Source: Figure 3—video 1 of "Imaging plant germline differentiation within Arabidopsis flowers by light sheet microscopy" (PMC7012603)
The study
The authors set up light sheet microscopy for live imaging of Arabidopsis thaliana flowers, aiming to follow germ cells and the surrounding floral tissues inside the flower over hours to days.

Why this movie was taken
It tests multi-day imaging of one detached floral bud, about 0.3 mm wide at the start. In sample preparation, sepals are removed to expose the anthers, and the bud is embedded in low-melting agarose with sugar-rich medium in a sealed tube, at 21°C. The plants carry two reporters, made by transforming asy1 mutants: H2B:mRuby2 (magenta), a tagged histone marking somatic nuclei, and ASY1:eYFP (green), a tagged meiotic chromosome axis protein used to mark meiocytes. The green channel can also pick up tissue autofluorescence. Single panel, shown as maximum intensity projections; 10x objective. Stated interval 60 min; the printed clock runs from 0.00 h to 94.01 h. The file has more frames than hourly time points, so some repeat. Scale bar 200 µm.

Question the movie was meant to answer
What happens to the floral organs of a detached bud during days of imaging, and where and when, if at all, is ASY1 signal seen?

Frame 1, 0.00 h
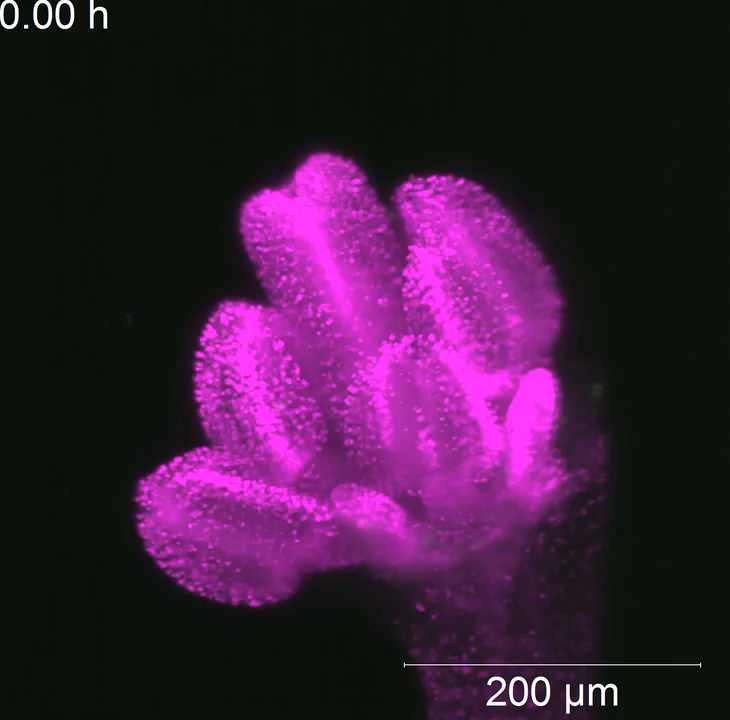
This young Arabidopsis flower has lost its sepals, leaving its inner organs exposed on the receptacle above the pedicel. At least four organs have the lobed form of anthers, each roughly 100 to 150 µm long with almost no filament showing. The longest organ, rising from the centre of the flower, is probably the gynoecium: it has nearly parallel sides, a notched tip and a bright internal midline instead of bulging lobes, although a fifth anther cannot be excluded. The two small, smooth organs densely packed with nuclei are probably petal primordia, which lag behind stamens at this age. The central anther sits between them, where a short lateral stamen belongs.

In each anther lobe, epidermis, endothecium, middle layer and tapetum normally enclose the male meiocytes. As these cells enter meiosis they load ASY1 onto the chromosome axes, where it supports pairing and recombination, and it is depleted from the axes as homologues synapse [PMC4504720]. ASY1:eYFP should therefore appear only transiently, deep in the lobes. The experiment asks whether a detached bud, fed by sugar-rich medium, can keep growing and carry its germ cells into that window.

At the start, H2B:mRuby2 marks many discrete nuclei across the organ surfaces, so the outer somatic layers look intact. The lobes are already shaped, but no clear ASY1 signal shows within them. The meiocytes are probably still premeiotic, although weak signal beneath the bright somatic layers could be missed, and a single time point cannot exclude that meiosis has passed.

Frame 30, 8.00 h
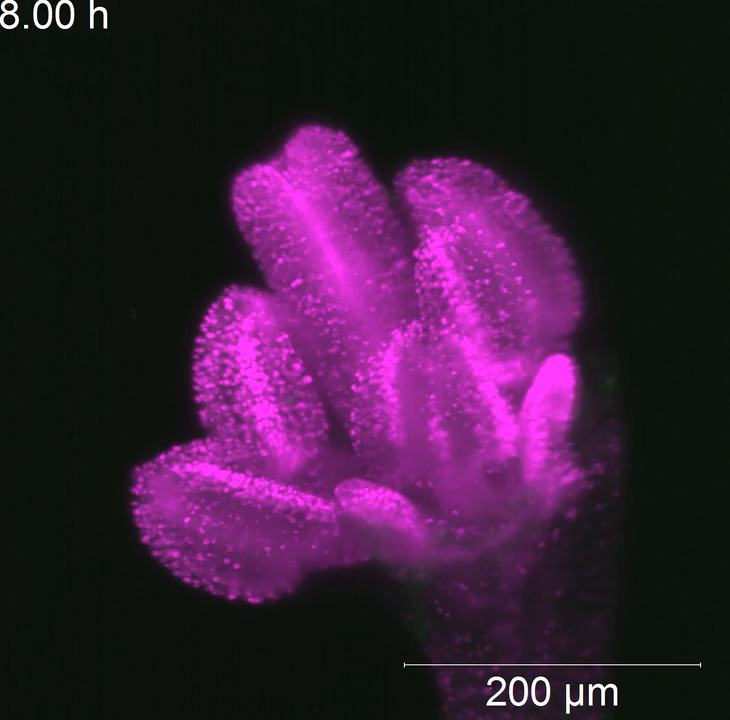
The detached bud is growing slowly and steadily. Over 8 h the cluster of floral organs widens and lengthens by about 5%, roughly 15 µm along its long axis, with the upper organs extending outward and no sudden swelling. Some of their displacement is shared with the pedicel, so it reflects whole-bud movement, but the gaps between organs also change. The upright petal primordium next to the anthers also looks slightly longer.

Growth at this pace fits turgor-driven wall expansion, probably combined with cell division, which hourly projections at this magnification cannot resolve. The sugar-rich medium is presumably replacing carbon once supplied by the parent plant. H2B:mRuby2 still marks discrete nuclei across the organ surfaces, so these somatic layers show no sign of collapse.

No ASY1:eYFP signal has emerged inside the anther lobes. The faint signal beside the pedicel lies outside any meiocyte-bearing tissue and is probably autofluorescence. A premeiotic germline remains the likelier reading, though still unproven.

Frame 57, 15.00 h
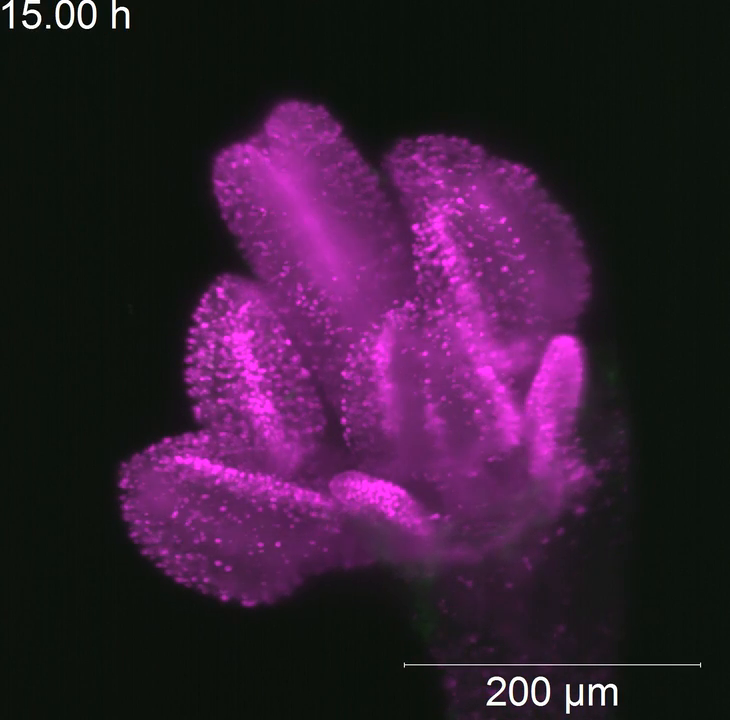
The detached bud is still growing at about its earlier pace: the cluster of organs gains roughly another 5% in length and 4% in width over 7 h, gradually and without a jump. The receptacle holds its place while the organ tips move outward, so this is mostly organ elongation. The upright petal primordium lengthens by roughly 10 to 15%, proportionally more than the whole cluster, as expected of an organ that starts late and must catch up.

In the longest organ, probably the gynoecium, H2B:mRuby2 steadily weakens along the midline, and the surface nuclei look dimmer. Cell expansion probably spaces nuclei apart, but bleaching or a changed optical path as the organ moves could also contribute. The petal primordia stay bright and densely nucleated, consistent with small, probably proliferating cells.

No ASY1:eYFP appears in the anther lobes. The faint signal along the receptacle rim and the flanks of the pedicel is slowly strengthening, possibly autofluorescence from tissue wounded by sepal removal. Continued anther growth keeps a later meiotic entry possible.

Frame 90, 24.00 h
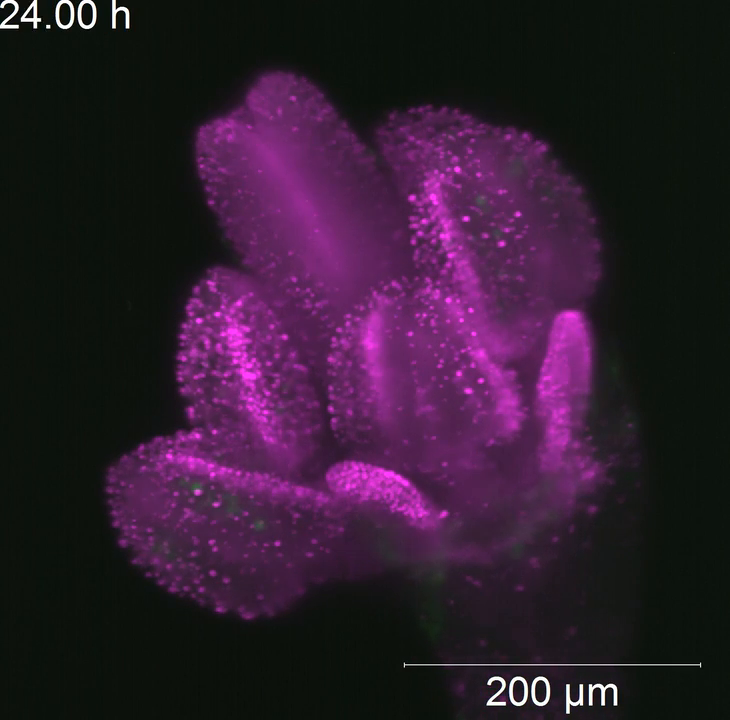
Some male germ cells have probably begun the meiotic programme. Faint patches of ASY1:eYFP emerge around 20 to 22 h and are clearer by 24 h, inside a lobe of the lowest anther and of the broad anther above the upright petal primordium. In the lowest anther they lie in a loose row along the lobe, where a column of meiocytes should be. This favours the start of ASY1 accumulation and supports the premeiotic reading of earlier notes. In other work, ASY1 is already detectable as foci in premeiotic G2, before it forms continuous axes in leptotene [PMC4504720], so this onset need not mean that axes have assembled. Autofluorescence must still be excluded by seeing whether the signal strengthens and then fades.

The other anthers show no clear signal, perhaps because they differ in stage or their lobes lie deeper. The longest organ, probably the gynoecium, is also negative, as expected of an organ without male meiocytes.

Growth continues alongside: the cluster lengthens by about 8% and the upright petal primordium by roughly 15%, so the detached bud still supports somatic expansion. H2B:mRuby2 dims further in the longest organ without any collapse, leaving expansion, bleaching and optics unresolved.

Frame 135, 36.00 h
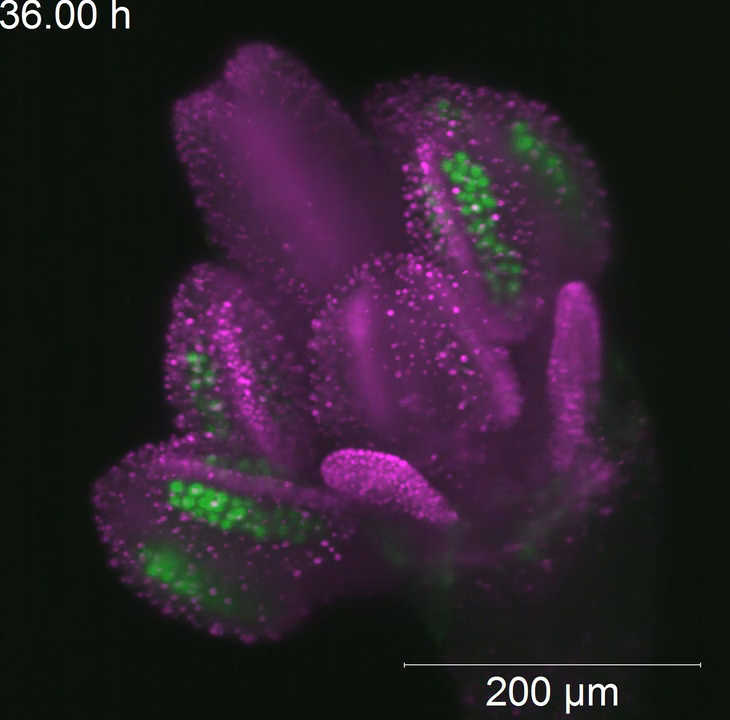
Male meiocytes are now accumulating ASY1 in bulk, so the detached bud has carried its germline into meiosis, probably early prophase I. The faint patches of 24 h strengthen steadily into columns of round, nucleus-sized ASY1:eYFP spots, roughly 7 µm across, in at least two lobes each of the lowest and broad anthers. This confined, cell-by-cell rise makes autofluorescence unlikely; fading has not begun.

Neighbours along a lobe switch on within a few hours of each other. In tobacco, cytoplasmic channels between meiocytes are thought to help such synchrony [PMC8138938]. Anthers differ more: the left middle anther becomes faintly positive around 28 to 30 h and clear by 36 h, some 6 h behind the first anthers, while the central one shows at most a few faint spots. Stage differences probably explain this. The longest organ stays negative, which fits its likely identity as the gynoecium.

Somatic growth continues: the cluster lengthens about 9% and the upright petal primordium about 15%, so H2B:mRuby2's further dimming does not signal failing tissue.

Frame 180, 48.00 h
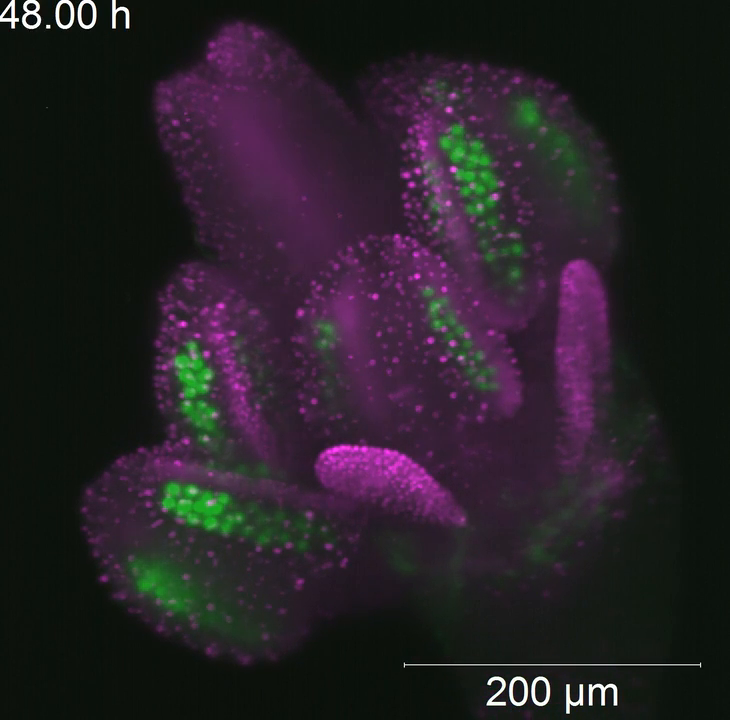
The central anther's meiocytes are now entering the ASY1-loading phase, the latest of a staggered series across the flower. ASY1:eYFP is barely detectable there at 36 to 38 h, forms a faint row of spots by 40 to 42 h and brightens through 48 h, while the opposite lobe rises almost in step, clearest near its tip. This is about 16 to 18 h behind the first anthers. The left middle anther rises most before 44 h, then levels off. Each anther thus seems to follow its own developmental schedule. The central one lies between the two petal primordia, where a lateral stamen belongs, and these stamens start later than the others.

The lowest and broad anthers hold nearly steady signal a day after onset, consistent with a prolonged prophase I. In other work, ASY1 is depleted from synapsing axes [PMC4504720], but protein remaining in the nucleus could keep these spots bright, so stage is uncertain. The broad anther's far lobe looks more diffuse, perhaps from depth. The longest organ, probably the gynoecium, stays negative.

Growth continues, with the cluster about 7% longer and the upright petal primordium about 10%.

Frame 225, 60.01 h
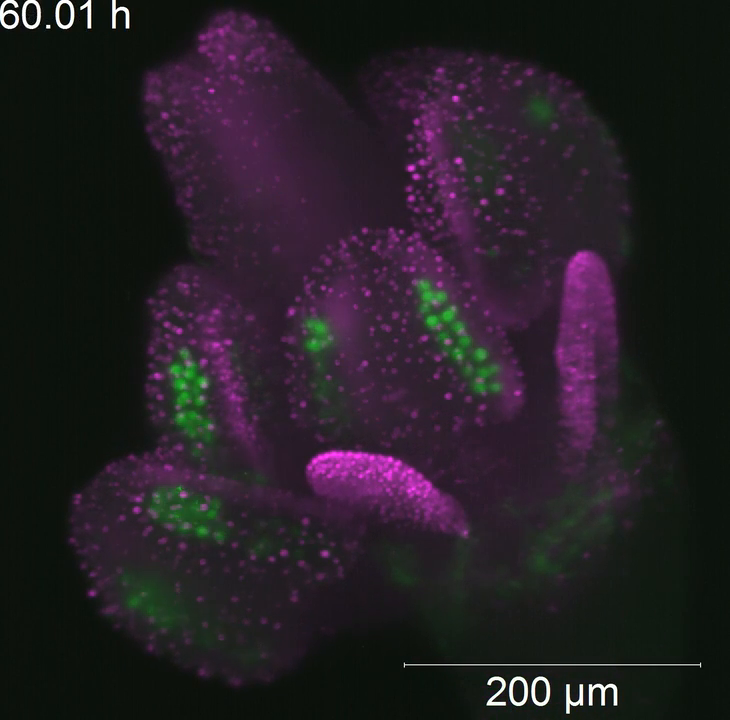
Meiocytes in the oldest ASY1-positive anthers are now clearing the protein, probably as they complete prophase I. The broad anther dims first, from about 50 h, and is almost negative by 60 h. In the lowest anther the far lobe and the dimmer basal cells also fade from about 50 h, while the brightest cells near the tip stay strong until about 57 h. Those round nuclear spots then dissolve in sequence: at 59 to 60 h the cells at the tip have blurred into a haze filling the lobe while the row nearer the base still holds compact nuclei. Such a cell-by-cell switch suggests ASY1 escaping from nuclei, perhaps at nuclear envelope breakdown, which in Arabidopsis meiocytes takes only minutes [PMC6559805]; no envelope marker is present to show it. In the broad anther, ASY1:eYFP lasts roughly 36 h from its first clear rise. This rise and fall meets the test set earlier and argues against autofluorescence.

General bleaching is an unlikely cause: the central anther's meiocytes brighten over the same hours and remain strong, while H2B:mRuby2 nuclei persist over the fading lobes. The left middle anther only begins to dim near 60 h. Loss thus broadly follows the order of onset.

The cluster lengthens by about 5%, somewhat slower than before, with the anther walls intact.

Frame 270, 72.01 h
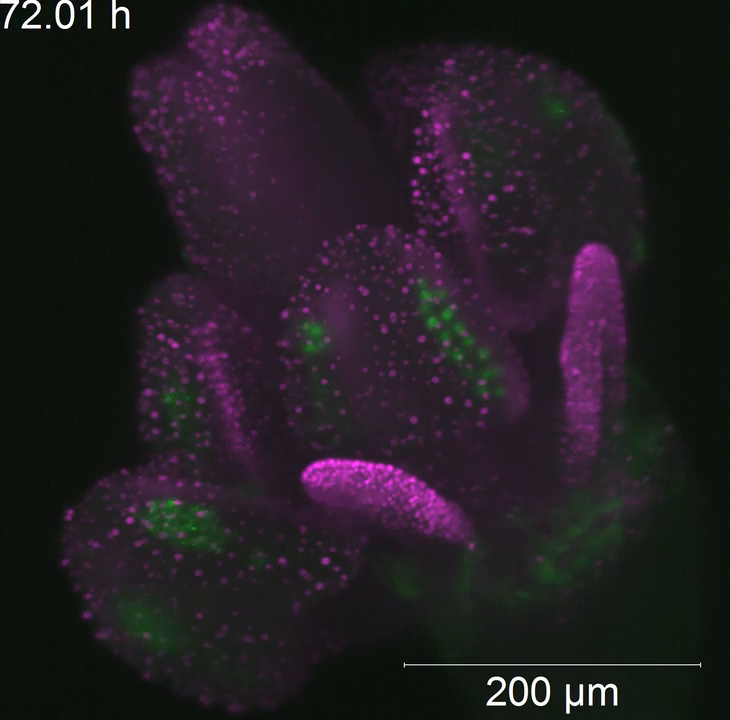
The left middle anther's meiocytes now clear ASY1, repeating what the lowest anther did several hours earlier. Their nuclear spots fade steadily from 60 to 65 h and have largely dissolved by 68 h, leaving faint haze and fine specks. With a first clear rise near 30 h, signal again lasts roughly 38 h, so meiocytes in different anthers seem to run a similar programme started at different times.

The central anther dims more gently, to a little over half its peak by 72 h, but its spots stay round and discrete. ASY1 is probably declining inside intact nuclei, before any dispersal. Some bleaching could contribute, although nearby H2B:mRuby2 nuclei remain distinct.

The lowest anther's last compact nuclei dissolve by about 62 h, completing the sequence from tip to base, and bright fine specks then shift within the haze. This mottled signal persists for 12 h after its sharp drop, so clearance is incomplete: it may be residual cytoplasmic ASY1 or autofluorescence from tapetum or developing walls. No meiotic divisions or tetrads are resolved.

Somatic growth continues, with the cluster about 4 to 5% larger and the upright petal primordium about 10% longer.

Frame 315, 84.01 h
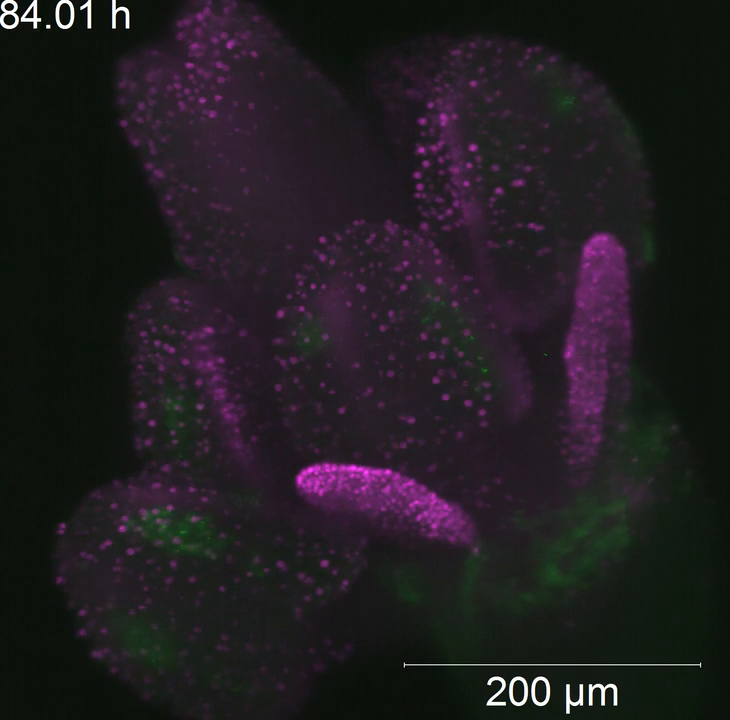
The central anther's meiocytes, the last to start, now clear ASY1 and end the staggered series. Their nuclear spots fade across the whole lobe from 73 h but stay discrete until 76 h. They then dissolve abruptly: at 77 h the tip of the lobe has blurred while cells toward the base keep compact spots, and by 78 h the whole lobe holds only an even haze, with the opposite lobe changing in parallel. The lowest anther dissolved in the same tip-to-base order, so a wave of nuclear release, perhaps at envelope breakdown, seems to follow a slower decline inside nuclei. With a first clear rise near 39 h, signal again lasts about 38 h. The starting time therefore differs between anthers more than the duration does, as expected if meiocytes leave prophase I on a fixed programme.

From 80 h, fine specks far smaller than the former nuclei appear along the emptied lobe and persist. Similar grains followed loss in the left middle and lowest anthers, so they probably belong to a later stage: ASY1 aggregates, or autofluorescence from tapetum or new walls. Divisions remain unresolved.

Somatic growth slows in the anthers: the cluster widens by about 2%, but the petal primordia still lengthen by roughly 6 to 10%. H2B:mRuby2 nuclei are dimmer but still discrete, so tissues look intact, though nutrients or maturation may now limit anther growth.

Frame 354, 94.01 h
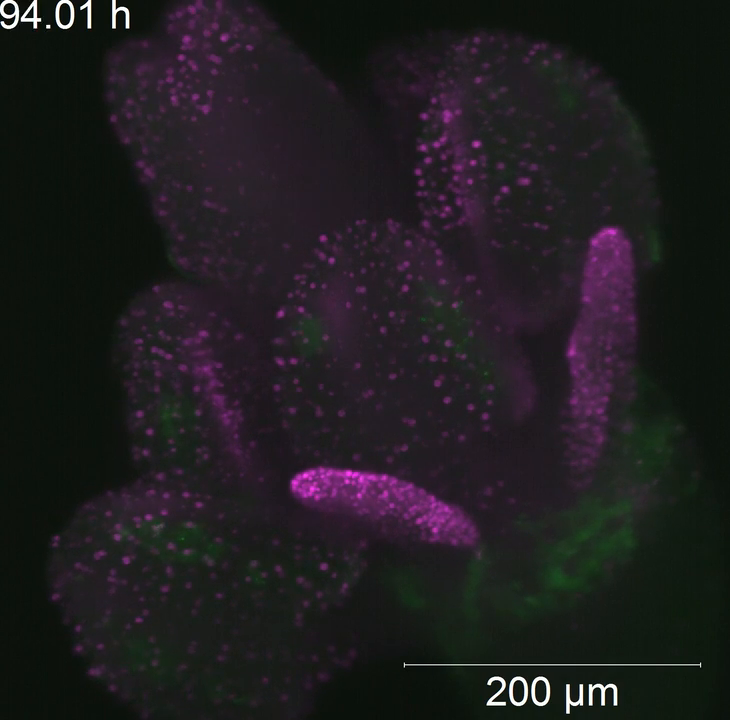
The germline stays in its post-ASY1 state as the last leftover signal drains away. The lowest anther's mottled haze, which outlived the nuclear spots, fades gradually through 94 h, while the signal beside the pedicel hardly changes. That contrast argues against general bleaching and favours slow turnover of residual ASY1:eYFP, although tapetal change could contribute. The central anther keeps only faint haze and specks that shift between time points, so their identity stays open. No anther regains nuclear ASY1, as expected of a single passage through meiosis, but divisions and microspores are not resolved.

The longest organ stays negative for all 94 h. This fits a gynoecium, which has no male meiocytes and whose few female meiocytes form later, deep inside ovules. If it is instead an anther, it may have passed this stage before imaging began, or its lobes may lie too deep to detect.

Growth continues unevenly: the cluster widens by only about 2%, while the petal primordia still lengthen by roughly 6% in 10 h, the pattern expected as late-starting petals catch up. Discrete H2B:mRuby2 nuclei persist, with no visible collapse, so the somatic tissues outlast the meiotic window, though limited nutrients or confinement may be slowing the anthers.

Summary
The detached bud, fed by sugar-rich medium, kept its anthers and petal primordia growing for 94 h while male meiocytes passed through a transient ASY1 phase. The cluster of floral organs widened from about 0.30 to 0.41 mm; both petal primordia roughly doubled in length. H2B:mRuby2 nuclei dimmed and spread apart on the anthers but stayed discrete, so surface tissues remained intact.

ASY1 normally assembles on meiotic chromosome axes and supports pairing and recombination. ASY1:eYFP appeared inside lobes of the lowest and broad anthers at 20 to 22 h, in the left middle anther at 28 to 30 h and in the central anther, probably a lateral stamen, at 36 to 40 h. It filled columns of round, nucleus-sized spots, then faded from 50 to 62 h in the first anthers, 60 to 68 h in the left middle and mainly 66 to 78 h in the central. Residual haze declined afterwards. The longest organ, probably the gynoecium, showed no clear signal. Anther growth slowed late, while the petals kept elongating.

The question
The movie answers clearly that floral organs survive and grow for about four days: 0 and 94 h show larger anthers, elongated petal primordia and no visible collapse. It also shows where and when ASY1 is detectable: columns inside the lobes of four anthers, absent at 15 h, strong at 48 h, reduced mainly to the central anther's nuclei at 72 h and lost from nuclei by 78 h.

Meiotic progression is answered only partly. Axis loading, divisions and tetrads are unresolved, and deep lobes or hidden anthers could escape detection. Signal around the receptacle is probably autofluorescence. Without an attached control, normal growth rate and timing cannot be judged.

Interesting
1. Onset differs by about 16 to 18 h between anthers, yet clear ASY1 signal lasts roughly 36 to 39 h in each. In other live imaging, meiosis from late leptotene to telophase II takes about 26 h after a premeiotic phase of at least 8 h [PMC6559805], so the ASY1 window probably spans premeiotic G2 and prophase I. Anthers may start independently and then run a similar programme. Moderately sure, with only four anthers. Track more flowers, identify lateral and medial stamens, and compare attached buds.

2. Nuclear ASY1 declines for hours, then dissolves abruptly into haze, from tip to base, within about 3 h in the lowest anther and 2 h in the central one; specks follow. Shared cytoplasm may coordinate exit from prophase, with ASY1 released at nuclear envelope breakdown before degradation. The near-synchronous loss and its order in these two lobes are fairly certain; the mechanism is a guess. Image nuclear envelope and microtubule markers every few minutes, and test mutants with altered cytoplasmic connections.

3. Signal around the receptacle strengthens from the first hours, rises about fourfold between 15 and 60 h and then nearly levels off, so it does not track meiocyte ASY1. Cells wounded by sepal removal may accumulate autofluorescent wall compounds or plastids. The rise is fairly certain, its cause uncertain. Image reporter-free buds, record emission spectra, and compare buds with sepals left on.

